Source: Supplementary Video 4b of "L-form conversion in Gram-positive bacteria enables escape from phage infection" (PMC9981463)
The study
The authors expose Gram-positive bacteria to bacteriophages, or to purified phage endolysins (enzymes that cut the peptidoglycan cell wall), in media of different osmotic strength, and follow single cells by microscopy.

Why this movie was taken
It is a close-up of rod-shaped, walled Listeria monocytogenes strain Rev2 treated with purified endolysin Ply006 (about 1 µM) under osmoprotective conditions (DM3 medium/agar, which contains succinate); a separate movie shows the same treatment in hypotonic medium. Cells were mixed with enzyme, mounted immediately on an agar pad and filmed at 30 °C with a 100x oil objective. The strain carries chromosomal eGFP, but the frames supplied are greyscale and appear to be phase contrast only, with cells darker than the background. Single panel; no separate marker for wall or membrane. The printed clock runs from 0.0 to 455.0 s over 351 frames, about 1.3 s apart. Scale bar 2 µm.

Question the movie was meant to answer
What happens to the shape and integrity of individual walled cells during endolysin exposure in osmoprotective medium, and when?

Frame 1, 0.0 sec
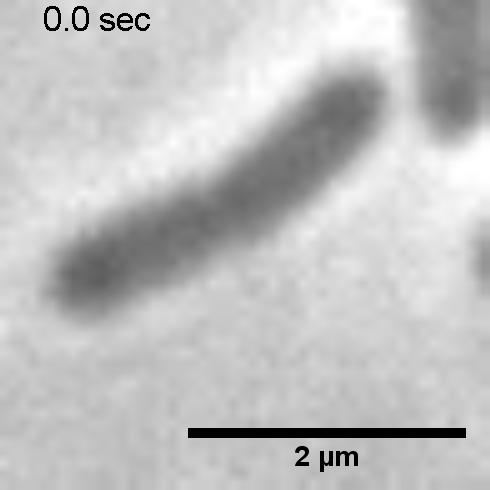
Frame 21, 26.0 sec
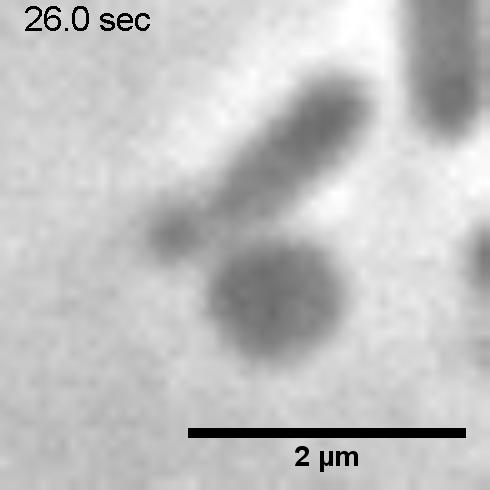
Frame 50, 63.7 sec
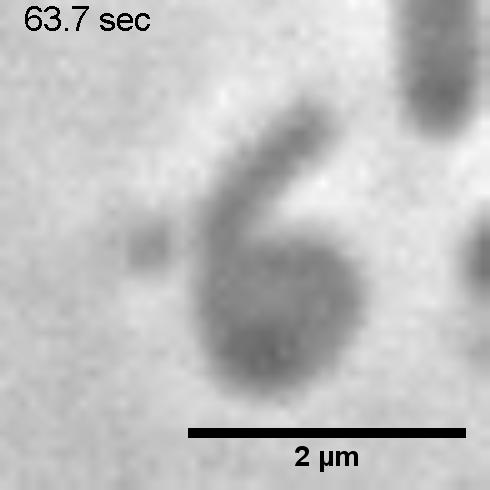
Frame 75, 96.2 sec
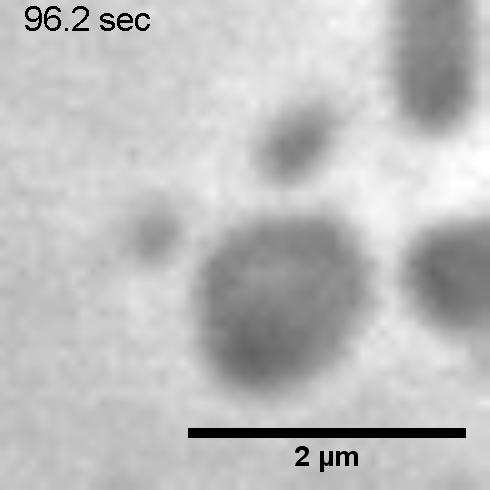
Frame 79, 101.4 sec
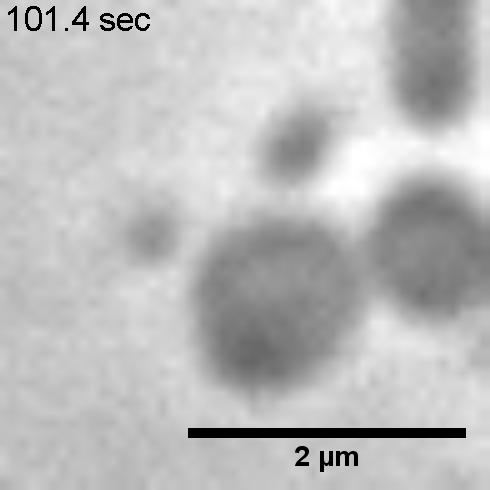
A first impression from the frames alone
The early bleb looks too small for the eGFP the rod halves have lost, suggesting protein enrichment in the bleb or a transient leak. Seen here: the bleb is about 0.5 µm across until 17 s on a rod of about 2.8 by 0.6 µm. Simple geometry makes that bleb roughly 9% of the rod volume if spherical. From the earlier notes on the wide-field recording, not these frames: the halves lose a fifth to a third of their eGFP by 18 s. If both hold, either the bleb concentrates small soluble protein while ribosomes and nucleoid stay behind, or some protein escaped the cell before the membrane sealed. Early filtration would mean the first material released differs from the cytoplasm left behind. A leak would mean that osmoprotected survivors pay an initial cost.

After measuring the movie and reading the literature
Early bleb takes a surplus of green protein
In two of two Listeria cells that could be followed, the first bleb pushed out after a phage enzyme cuts the wall looks richer in green protein than the rod it leaves, and most of the rod's missing protein is in the bleb and not lost outside, although the bleb's true depth was never measured.

Three tests this claim needs cannot be run here: bleb volume in depth, raw eGFP, and markers for ribosomes and DNA. What follows rests on two cells.

Endolysin Ply006 cuts a hole in the Listeria wall and the membrane pushes out as a bleb. The first reader thought the bleb too small for the eGFP missing from the rod, and proposed enrichment or a leak. The close-up is greyscale, but it enlarges one cell of Video 4a, 133 frames later, so that cell's eGFP can be followed.

The observation holds. The bleb is 0.43-0.50 um wide over most of the first ten seconds, about 8-11% of the rod. Rod cores lose 25-35% of their eGFP while the neighbours' totals stay within about 1%, though one neighbour box drifts by 12%. The rod thins by about 6%, worth 8-9% of signal.

A leak is unlikely to be the main cause. Rod plus bleb keep 95% of the eGFP in the target and 91-103% in a second cell, event B. The same measure shows abrupt losses elsewhere: a late rod in 4a and two bursting hypotonic cells. A loss of about 5% stays possible. A third cell, event C, falls to 65%, but its bleb left the box, so it counts for neither side.

Enrichment is favoured, not proved. In two of two cells followed through onset the bleb outshines the rod by more than a uniform sphere of its measured size should. Against it: a true diameter of 0.64 um would remove the target's excess; event B's rod thins enough to account for much of its loss by volume; and phase darkness, nearly steady in the close-up, pales in the right half in 4a and in event B. A fourth cell, seen late, has a rod poor in eGFP beside a bright vesicle, which says little about early blebs. Video 1 does not help: its readings overlap a vesicle.

The cause is untested. Mobile protein may pass ahead of a crowded cytoplasm, by flow or by diffusion.

The source paper says protrusions are filled with cytosolic content; Fig 1 shows dim rods near bright vesicles without comment in the passages read, and Figs 3h and 4b show the experiment without an eGFP measure. The nearest other paper opened, on B. subtilis endolysin vesicles, describes extruded blebs and dying cells. Left as new is the kept total with a brighter bleb, in two cells of one movie. Seven searches found no such measurement.

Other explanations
1. Leak before sealing as the main cause: about 10%. The same measure sees abrupt losses: one rod late in 4a drops from 10466 to 4938 in its box over two frames, core 18 to 3 (the remainder is taken to be a neighbour), and two hypotonic cells fall to about 0. The target does not. A loss of about 5% is 4 null sd and is not excluded; colour compression or an optical section could also give it. Event C's fall to 0.65 could be a leak, but its bleb left the box.
2. Bleb volume underestimated (hidden depth, non-spherical shape, rod halo trimming the edge in phase): about 30%. Needs about 0.64 um in the target. Event B's brightness ratio counts against it, B's volume budget does not.
3. Bleaching or focus: under 5%. Neighbour totals are stable and the fall starts with the bleb. If the green channel is a confocal section, a z shift is not fully excluded.
4. Quenching in the rod: under 5%; would not keep the total.
5. Water entry diluting the rod: under 5%; the rod thins.
6. Passive partition into a less crowded bleb versus flow-driven sieving: both are enrichment and cannot be separated here.

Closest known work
PMC9981463 (source, opened in passages): same cells and bleb stages; does not say which content enters first.
PMC5589764 (opened in passages), the nearest other paper: endolysin holes in B. subtilis, membrane blebs extruded and released, most cells dying with lost membrane integrity. Same: blebs through an endolysin-made hole. Left as new here: the eGFP total is nearly kept and the bleb is brighter than the rod, in two cells.
Not opened, openings only: PMC4834629 (explosive lysis liberates cytosol), PMC7925416 (GFP mobility in Listeria), PMC12187137 and PMC4488752 (nucleoid and polysome segregation in E. coli).
Seven searches only.

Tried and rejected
Two scripts crashed and were redone (a check as 11, a check as 31). Event C could not be budgeted: its bleb leaves the box and touches neighbours, and the total falls to 0.65. Other 4a conversions that collapse within a frame or two (about frames 58 and 75) have no early bleb to measure. Bleb fits after frame 18 are unreliable. Video 1: the upper half that looks dim at 30 min reads 172, higher than 136 at 0 min, because the box overlaps the bright vesicle; not used as support. Withdrawn from my first draft: that the late leaking rod stays phase-dark (its box was already pale, 179-185), and a 4a background value I had not measured. Sliding-null sds for neighbours are inflated by other cells crossing their boxes. Colour comes from a compressed composite, so values are relative.

